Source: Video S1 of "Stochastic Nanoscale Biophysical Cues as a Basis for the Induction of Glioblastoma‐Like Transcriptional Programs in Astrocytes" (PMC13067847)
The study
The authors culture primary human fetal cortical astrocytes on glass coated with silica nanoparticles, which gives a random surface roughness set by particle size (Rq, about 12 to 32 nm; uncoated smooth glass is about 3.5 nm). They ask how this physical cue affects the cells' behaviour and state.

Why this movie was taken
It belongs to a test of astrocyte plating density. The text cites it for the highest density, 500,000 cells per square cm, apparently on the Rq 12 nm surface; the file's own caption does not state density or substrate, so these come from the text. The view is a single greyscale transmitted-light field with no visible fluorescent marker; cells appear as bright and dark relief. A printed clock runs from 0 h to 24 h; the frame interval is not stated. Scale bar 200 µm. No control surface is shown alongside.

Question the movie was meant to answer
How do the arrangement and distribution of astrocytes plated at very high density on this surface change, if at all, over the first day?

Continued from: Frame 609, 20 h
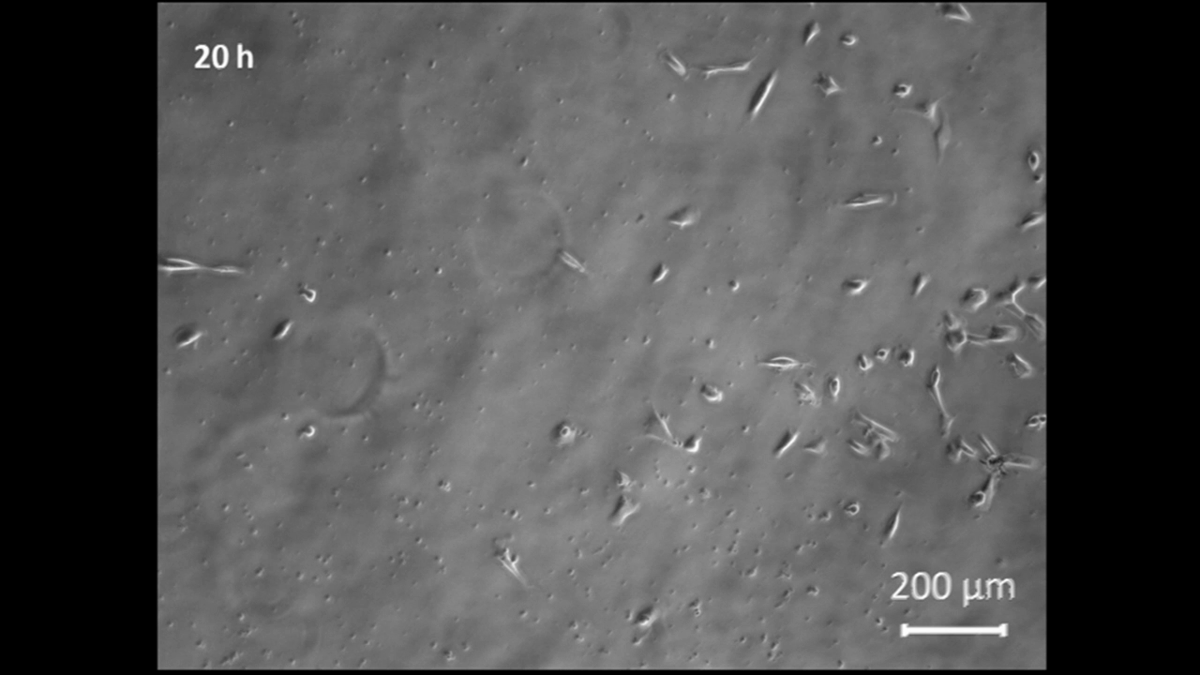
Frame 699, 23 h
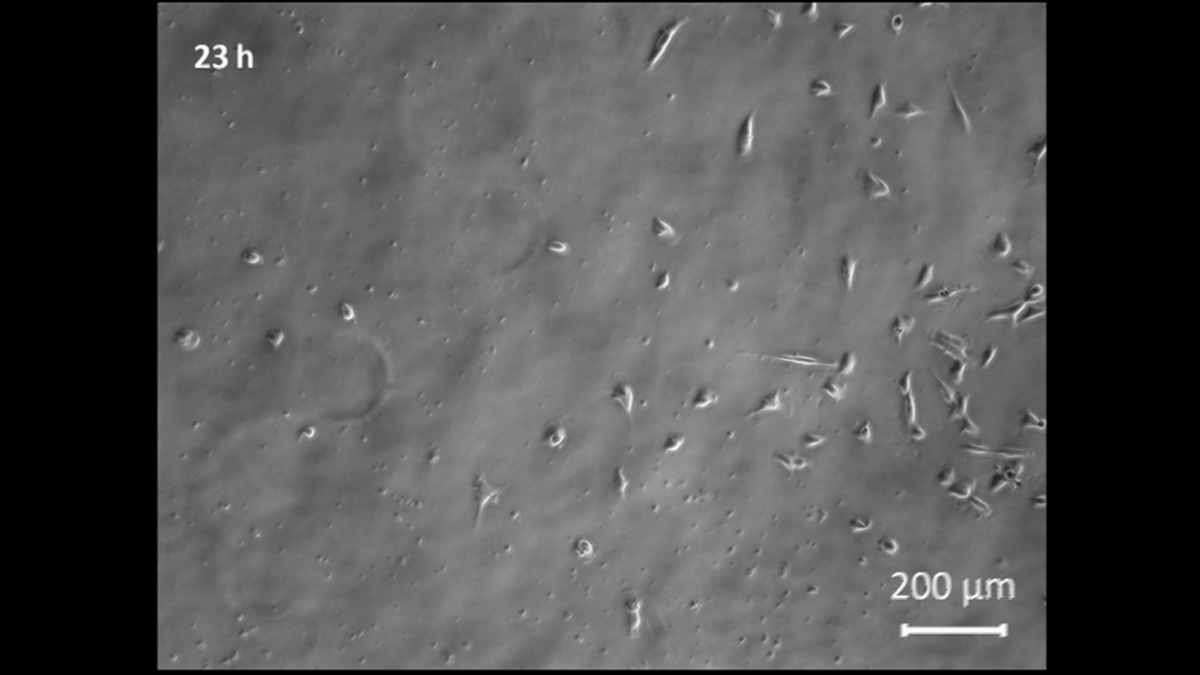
The astrocytes keep making and breaking contacts without rebuilding a sheet, so cohesion no longer visibly overcomes grip here. The star at the right sheds its arms around 21 h. Separate cells then surround a small, rough core that stays in place but recruits no lasting mass, so it may be tightly bound cells or partly dead remnants. Above it, a branched chain breaks up by late in the 21 h period. Cells then align into a diagonal chain over 200 µm long during 22 h, which thins to a fine link and parts by 23 h. Crawling cells probably stretch their junctions until these fail, while adhesions hold.

Left of these chains, one spindle barely moves but lengthens from about 80 to 185 µm, its tip reaching a neighbour, as expected for actin- and microtubule-supported process growth on anchored ends. Elsewhere shape remains reversible: the far-left spindle pair is lost around 22 h, with a compact cell nearby. A cell that rounds up below centre could be entering mitosis, retracting or dying.

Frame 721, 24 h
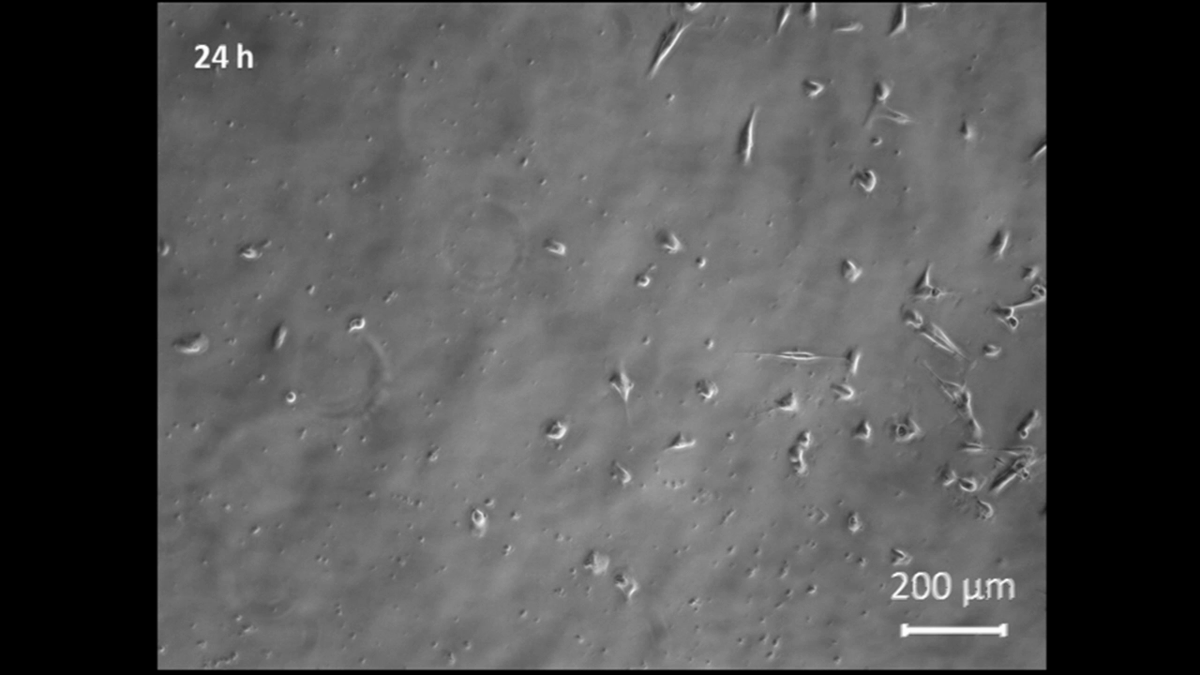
The surviving astrocytes end the day still trading contacts and shape, with most of the substrate bare. By 24 h the rough core at the right has drawn out into a diagonal bundle roughly 100 µm long, so my suggestion of partly dead remnants now looks less likely. Above it, a compact group realigns into slender parallel cells touching a rounded neighbour, while an upright elongated body gives way to a flatter, compact cell. The long spindle nearby barely moves, consistent with firmly adhered ends.

Elsewhere, several slender or branched cells shorten, probably as adhesions release and actomyosin retracts their processes. The cell that rounded up below centre flattens again, which argues against death, and a neighbour now lies beside it.

Overall, the crowded carpet tore, peeled and left as aggregates by about 11 h, and no sheet reformed. Collective tension overcoming grip remains the best explanation, but without a smooth-glass control its dependence on roughness is untested here.

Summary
Astrocytes in a crowded layer grip the glass through integrin adhesions while junctions and actomyosin pull them together; arrangement reflects that balance. From 0 to 4 h, the cells stayed a nearly continuous carpet, constantly reshaping. Small smooth areas opened and refilled, together under 1% of the field, and most round cells disappeared. From about 5 h, gaps enlarged and merged, bordered by arched rims and bridged by stretched cells: roughly 5-7% of the field was bare at 7 h and nearly a third at 9 h. Views are about 20 minutes apart, and in single steps near 9 h a rim recoiled about 270-370 µm, far faster than astrocyte wound fronts advance (about 13 µm per hour, PMC5837971). By 10 h the sheet had balled into thick, lobed aggregates. The visible mass left the field during the 11 h period, leaving mostly bare substrate, scattered adherent cells and a taut multicellular cord. That cord later broke up, and through 24 h the survivors spread, rounded, joined and parted without rebuilding a sheet, while separate cell bodies roughly doubled in number through dispersal, immigration or division. Collective tension exceeding adhesion, probably actomyosin-driven, best explains the collapse, although force, adhesion and viability were not measured, and fluid motion may have carried detached pieces.

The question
The arrangement changes drastically: a nearly uniform carpet becomes large multicellular aggregates, then sparse cells on mostly bare substrate. The 0 and 4 h frames show the carpet, 7 to 9 h the tearing, 10 h the aggregates, and 11 and 24 h the cleared field. For this field, the movie answers clearly how distribution changes up to aggregation. Overall it answers partly: the aggregates leave view, so their final number, size and spacing are unknown, and the emptied field does not mean the cells died. One field cannot show how general this is. The paper's only other movie follows two labelled spheroids that touch and round up together, so neither movie shows smooth glass or a lower density, and neither roughness nor crowding can be named as the cause.

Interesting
1. Small gaps closed before about 6 h, whereas most later ones grew. This could mean a critical gap size or rising tension, as in tissue dewetting; in a model of epithelial sheets, whether holes close or persist depends on substrate friction and cell activity (PMC13469578). Confidence is moderate. Laser-cut holes of set sizes, with and without blebbistatin, plus traction force microscopy, would test it.

2. Single cells stayed attached where the sheet peeled, and several rounded cells respread. Failure may therefore be collective rather than a loss of each cell's adhesive ability. Cartilage progenitors on coarser silica-particle surfaces also formed aggregates within about 10 h, read there as a cell layer contracting through cell-cell contacts, and calcium chelation delayed or prevented it (PMC6497223). Confidence is fairly high that adhesion persisted, moderate about the cause. N-cadherin blockade during dense plating, with a viability dye and paxillin imaging, would test it.

3. The cord's remnant knotted near 14 h, then loosened into separate cells by 17 h. Cohesion may be reversible in small groups that keep anchorage. Confidence is low to moderate, because cells cross the field edge. Tracking labelled nuclei in patterned clusters of different sizes would separate dispersal from immigration and division.

